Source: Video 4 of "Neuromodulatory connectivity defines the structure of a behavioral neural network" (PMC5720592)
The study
The authors use genetic drivers to target neurons that carry receptors for the ecdysis hormones ETH, Bursicon and CCAP, then suppress, activate or image them. They study how these neurons relate to pupal ecdysis, the behavior of abdominal movements that is part of the molt.

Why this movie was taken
To record behavior as muscle calcium signals, so that it can be analysed in the same way as neuronal calcium traces. One otherwise unmanipulated pupa expresses the calcium sensor GCaMP6s in muscle (24B-Gal4 driver). It is imaged through its bleach-cleared case from the ventral side, in a single confocal plane with the pinhole wide open (4X objective), at about 1 Hz. The caption gives a 45 min record played at 20X; whether this file covers all of it is unsure. Signal is shown in false color; no color key or scale is given. The solid white line marks the pupal case boundary below the head (top). A non-muscle signal from the salivary glands can also be visible. Printed phase labels are the authors' names for stages of the behavior.

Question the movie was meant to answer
Where and when does calcium change in the body wall muscles during pupal ecdysis, and does its pattern change over time?

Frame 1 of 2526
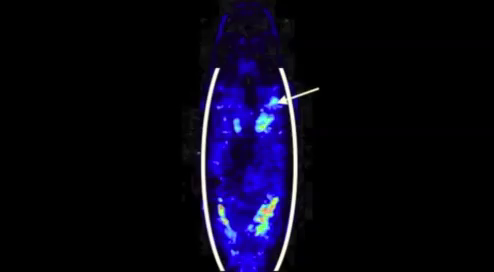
This is a *Drosophila* pupa about to be followed through pupal ecdysis, whose contractions evert the head and push out the adult appendages; the actual molt is limited to the cuticular linings of gut and tracheae [PMC8331185]. The motors are body wall muscles, and about half of the larval muscles persist to this stage [PMC8331185]. In earlier work, ETH from peripheral Inka cells acts on central neurons, including those that release CCAP and Bursicon, and these networks order the motor program into successive phases. Motor neurons then depolarize the muscle, and calcium enters the cytoplasm and triggers contraction. GCaMP6s in muscle therefore reports the motor output, though it decays slowly and, at about 1 Hz, blurs single twitches.

At the start, activity is restricted rather than body-wide: the strongest calcium signal lies in two oblique patches flanking the posterior abdomen, larger on one side, while the mid-abdomen is near baseline. These are probably posterior muscle groups, but one frame cannot separate a contraction from steady brightness. The paired anterior signals, also unequal, may include salivary gland; the arrow marks one spot there without naming it. No phase label is shown, so whether the program has begun remains open. Signals that rise and fall would identify active muscle.

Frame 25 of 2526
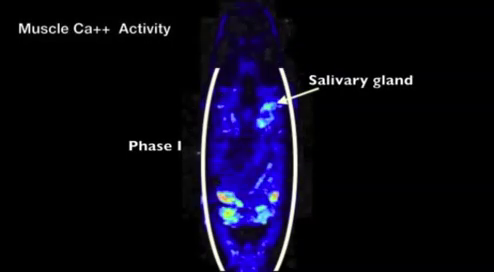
The posterior abdominal muscles pull the abdomen forward, off the rear of the case, and their drive shifts between sides. The active rear margin advances and a dark gap opens behind it, as expected for the sustained posterior compression, or lift, of Phase I [PMC8331185]. Meanwhile the broad patches resolve into muscle groups that rise and fall. Lateral groups on both flanks recruit forward together, more strongly on the initially stronger side. The initially weaker side's lateral group then loses calcium first while the groups behind it stay high; the opposite flank's follows. A slender oblique fiber lights and fades on the weaker side just before a mirror-image fiber appears on the other, and the stronger rear charge passes to the initially weaker side. Central circuits are probably recruiting left and right motor neurons partly together and partly offset, but one such exchange does not establish a rhythm.

These changes make steady brightness an unlikely explanation for the posterior signal. Muscle near the midline of the mid-abdomen stays low. The labelled anterior signal is salivary gland, so its changing shape need not mean muscle activity; body movement may be displacing it.

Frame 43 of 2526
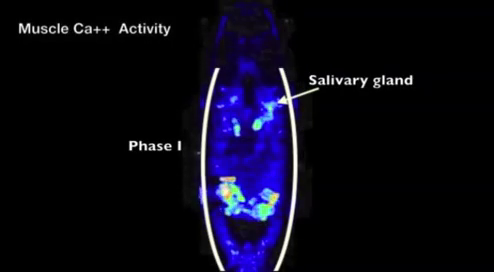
Motor drive now advances anteriorly on the initially weaker side, while the opposite side is recruited further back. On the first side, calcium rises in the more anterior lateral group for a second time as the rearmost group dims. The oblique fiber opposite fades over the same period, and calcium then builds in the posterior muscles on that side. This repeat strengthens the case for offset left and right motor output and fits a wave rolling forward, though its period is still unmeasured.

The newly active group soon narrows into a thin transverse band, and the groups behind it close up into a nearly continuous mass on both sides. Small signals also appear across the ventral midline between them. The muscles are probably shortening and drawing segments together, although tilting out of view could also narrow the band. Activity then holds rather than advancing, either from sustained drive or slow GCaMP decay.

Both anterior gland-like signals change shape meanwhile, probably because the contractions push internal tissue around.

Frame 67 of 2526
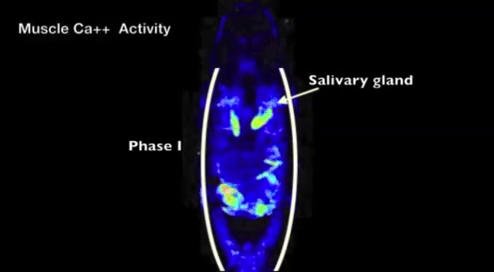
The motor program now sends activity further forward, on alternating sides. Calcium first falls in the initially weaker side's anterior band and the groups behind it, so the earlier hold was temporary. The opposite posterior muscles peak next. A lateral fiber ahead of the rear mass on the first side then lights, intensifies and fades. Finally, separate fibers light on the opposite side up to the mid-abdomen, which had been quiet, while the posterior signal there shrinks.

This strengthens the case for posterior-to-anterior waves, with central circuits probably exciting left and right motor neurons out of step. The last advance is too coarsely resolved to show whether segments fire strictly in order. The rear muscles never fall to baseline, through repeated drive or slow GCaMP decay.

The anterior gland-like signals nearly vanish, then return as paired elongated bodies. Contractions probably shift the glands through the imaged volume, though calcium changes within them remain possible.

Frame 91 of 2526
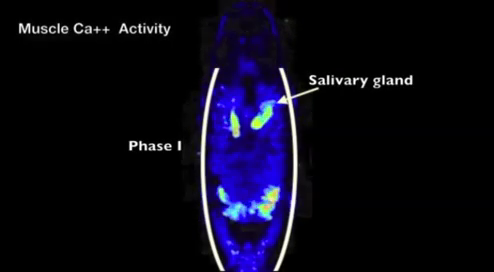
The muscle waves now run the length of the body, first on one side and then on the other. On the side where mid-abdominal fibers had just lit, these go dark as fibers beside the labelled gland light and then fade. Posterior muscles on both sides next charge together, joining across the midline. Activity then leaves this reservoir on the initially weaker side only: its rear signal drops while a ladder of separate segmental muscles lights from mid-abdomen to the anterior body, and this ladder soon goes dark.

Left and right thus seem to share posterior drive but take turns sending it forward, perhaps because central circuits inhibit the opposite side. Earlier work proposed that such waves loosen the pupa from its old cuticle. The opposite rear muscles are now stronger, so that side may go next.

Some anterior shape changes I attributed to gland displacement were probably muscle firing over it. The glands fade during the shared contraction and return to nearly their former shape, which still favors displacement.

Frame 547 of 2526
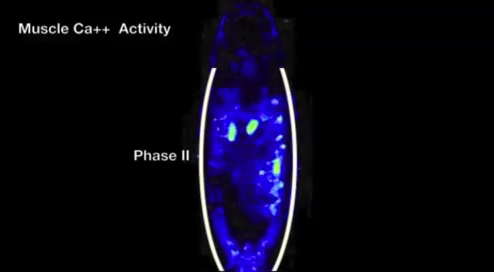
The motor program has crossed from Phase I into the labelled Phase II, and its output is becoming one-sided. Through the second half of Phase I the waves are a steady alternation: each flank sends a sweep toward the anterior body about every 35-45 frames, and the other flank fires roughly halfway between. One earlier event breaks the pattern: after a sweep on the flank opposite the labelled gland, the other flank's rear muscles fall nearly silent and a gap opens beside them for about 40 frames, as if the whole abdomen bent. That resembles an isolated swing.

At the switch, the shared rear drive collapses. The opposite rear muscles hold a strong charge alone that does not reach the anterior body, and both sides then fall almost silent. Muscles on the labelled-gland side charge next, and calcium spreads along that flank toward the anterior body while the opposite flank is dark.

The rapid rear decline suggests that repeated drive, not just slow GCaMP decay, sustained the earlier signal. Phase II probably corresponds to the ecdysis swings of earlier work. The darkened opposite rear and the shortened, rearward-shifted glands fit body movement. Neurons releasing CCAP and Bursicon can trigger this switch in other pupae [PMC4581697], but here only muscle is seen. One sweep does not establish alternation of swings, and head eversion is not yet evident.

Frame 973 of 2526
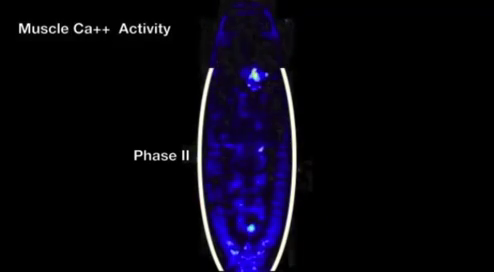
Phase II becomes a strict alternation of swings, and the head probably everts early in it. At first the active flank changes every 10-20 frames, with rear muscles leading and calcium running forward to the level of the glands. Around frames 571-596 anterior tissue pushes past the head boundary, the paired gland bodies disappear and a compact signal appears at that boundary, so eversion and a forward shift of the glands are likely, although the head is not resolved and anterior muscle remains possible. This fits the 1-2 min delay reported from switch to eversion [PMC4581697].

Swings then slow, from about 30 to about 55 frames per cycle. Thin fibers across the anterior part of the other flank light during each column, probably the contralateral brace described after eversion [PMC8331185], so one-sided columns are not one-sided drive. Columns still start at the rear or along their whole length, and their sideways shifts fit bending. Near the end a rear charge, strongest opposite the labelled gland, dies without a forward sweep and leaves one midline spot that lit with it: the rhythm is breaking up.

The unchanging speckles behind the abdomen are probably fixed to the case or old cuticle, so the earlier dark rear partly reflected the animal's withdrawal.

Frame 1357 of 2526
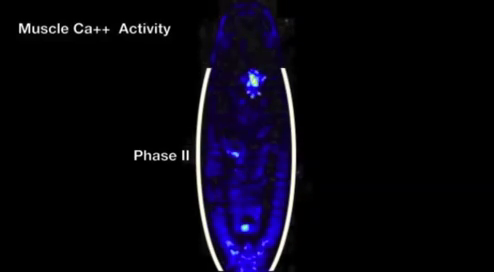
Phase II persists, but its waves have reversed direction. Each long column on the flank opposite the labelled gland now lights at its front end first, and its rear part peaks about 8-12 frames later and fades last; earlier swings ran the other way or lit together. The same reversal after head eversion is known from other pupae [PMC8331185], so central circuits have probably changed the order in which segmental motor neurons fire. Strict alternation also loosens. The labelled-gland side fires weaker columns or only rear groups, and twice the paired rear groups fire together on both sides, so any mutual inhibition between left and right circuits is probably not constant.

The last cycle shows all of this: a strong column, rear groups on both sides, near silence with scattered spots, then paired rear groups. A midline rear spot lights behind them only after they have fired, and outlasts them. It recurs with rear charges, which fits a separate terminal muscle group, although movement into view is possible.

Calcium no longer reaches the anterior case as in Phase I. This need not mean silent anterior segments, because eversion has probably moved the abdomen, and its front may now lie near the middle of the case. The compact signal below the head stays bright throughout, supporting salivary gland over rhythmic muscle.

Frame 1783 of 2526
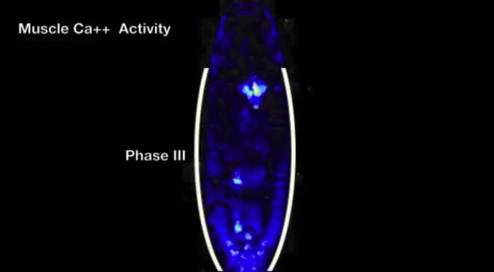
The motor program has moved into the labelled Phase III, probably post-ecdysis, but the change is gradual. Before the label, late Phase II bouts already combine a front-to-rear column, usually opposite the labelled gland, with rear muscles firing on both sides, and near silence separates many of them. The label appears during one of these silences. An oblique rear fiber then lights, and separate segmental groups fire along the same side as far as the middle of the case. Weaker groups join opposite, and the lead passes to that side, whose column is still lit when rear muscles fire together across the midline. As this burst decays, a mid-abdominal group lights ahead of it on the first side.

Central circuits have probably added a separate segmental ladder at the start of the bout and kept the shared posterior contraction at its end. The study's own bright-field record labels this phase compression and stretch of the abdomen, and the shared burst may be part of that. Left-right offset persists, so the Phase II pattern is modified rather than replaced. The midline rear spot lights just before the shared burst here, so that group is not simply recruited last. The compact signal below the head stays bright, consistent with gland.

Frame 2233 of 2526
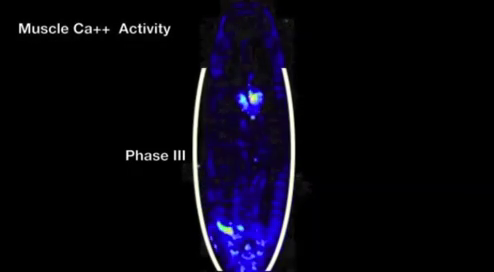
Phase III has settled into bouts about 90-95 frames apart, five in this interval, separated by near silence: the abdominal muscles stay almost dark before firing, so central drive nearly switches off between bouts. In the latest one, segmental muscles light nearly together as a regular ladder on the side that led the earlier Phase III bout, with rear groups active on both sides. Recruitment broadens to the opposite side and the body edges, then contracts to one continuous column on the leading side while the other side goes dark. The front groups fade before the rear ones, so each bout still runs from front to rear. Afterward the rear muscles fire on both sides, then opposite, then as an oblique fiber on the leading side.

The side that keeps its column switches from bout to bout: leading, opposite, leading, opposite, leading. Left-right alternation thus survives at a slower scale, on top of shared drive.

Activity stops near the middle of the case, probably the front of the compacted abdomen. Such contractions may raise pressure that drives hemolymph into the lengthening appendages [PMC8331185], which this movie cannot show. The compact anterior signal, bright and two-lobed through silence and bout alike, further supports paired salivary glands; it drifts slightly rearward, which fits compaction.

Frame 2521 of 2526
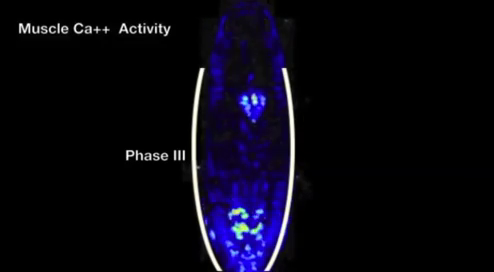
The motor program is still cycling in Phase III as the record ends, and this bout follows the same order as the first one I described: leading side, opposite side, then both rears together. The abdomen is nearly silent at first, with only a weak rear signal on the leading side, so drive there may not stop completely between bouts. Small rear spots appear, then segmental muscles fire on both sides up to the middle of the case, more strongly on the leading side. That side goes dark while a column persists opposite. Paired muscles in two neighbouring rear rows then light across the midline.

The three bouts in this interval, about 90-110 frames apart, end their column stage on the opposite, the leading and again the opposite side. This continues the switching of the preceding bouts, so central circuits seem to hold two versions of the bout and use them in turn. In both versions the front groups fade first and the rears finish, which is the front-to-rear flow reported for post-ecdysis [PMC8331185]. The shared rear contraction follows the anterior groups, so it may realign the abdomen after they compact it, but neither force nor pressure is measured here. The probable gland signal holds its place and outline throughout.

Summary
Muscle calcium in this pupa reports the output of a motor program that changes in stages. Earlier work places ETH, CCAP and Bursicon circuits upstream, but this movie shows only muscle. No clock is shown; if the file holds the full 45 min, one frame is about 1 s.

- Phase I (to about frame 500): the abdomen lifts off the rear of the case by frame 21, posterior muscles hold shared activity, and the flanks take turns sending it forward. From frame 246 to 496 each flank sweeps every 35-45 frames, with the other about halfway between and no turn missed.
- Phase II (label from about frame 506): shared rear drive collapses and single flanks fire in turn, probably swinging the abdomen. The head probably everts around frames 571-596, when tissue passes the head boundary and the gland bodies vanish, though it is not resolved. Swings then slow to about 55 frames per cycle. By frame 980 the columns run from front to rear.
- Phase III (label from about frame 1706): bouts about 90-110 frames apart, separated by near silence, combine segmental ladders, one-sided columns and shared rear contractions.

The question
The movie answers this clearly for body regions and sides in this one pupa, and only partly for individual fibers. Calcium changes mainly in paired segmental muscles of the abdomen, and its pattern changes in side, direction and reach. In Phase I (frames 25-91) it runs from a shared posterior pool to the anterior body, one side at a time. In early Phase II (547-930) it forms single-flank columns that alternate and start at the rear or light together. Later in Phase II (980-1357) the front of each column leads by about 10 frames, and bilateral rear firing appears. In Phase III (1783, 2233, 2521) activity reaches only the middle of the case, each bout still runs front to rear, and each includes a shared rear contraction. The reach is partly set by body movement: after eversion the front of the abdomen probably lies further back. Slow sampling, slow GCaMP decay and movement through the plane hide exact segment order, and signal strength cannot be read as force.

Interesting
1. The body withdraws rearward as the head everts. The gland bodies drift backward before frame 571, and the gap behind the abdomen in Phase I is later occupied by active muscle. In the study's bright-field record another pupa likewise loses the gap behind its abdomen early in Phase II, as the anterior body changes shape. The withdrawal may make room for the head. Fairly sure. Test: brightfield tracking of body and head alongside GCaMP.

2. Wave direction reverses between about frames 930 and 980, well before the Phase III label, and Phase III bouts then switch the flank that keeps its column (1801 to 2521, eight bouts in strict turn). Other pupae also reverse after eversion [PMC8331185]. The rhythm for sides may be separate from the one for direction. The reversal is sure here; its cause is unknown. Test: image motor neurons on both sides while silencing CCAP neurons after eversion.

3. Around frames 196-241, in mid Phase I, one flank sweeps and the body seems to stay bent, with a gap along the labelled-gland flank. It may be a premature swing. The labelled gland region brightens along the kymograph line then, but the gland's own signal stays level, so displacement is the likely cause rather than gland calcium. Low confidence for the swing. Test: count such events in many pupae, with CCAP neuron calcium recorded.

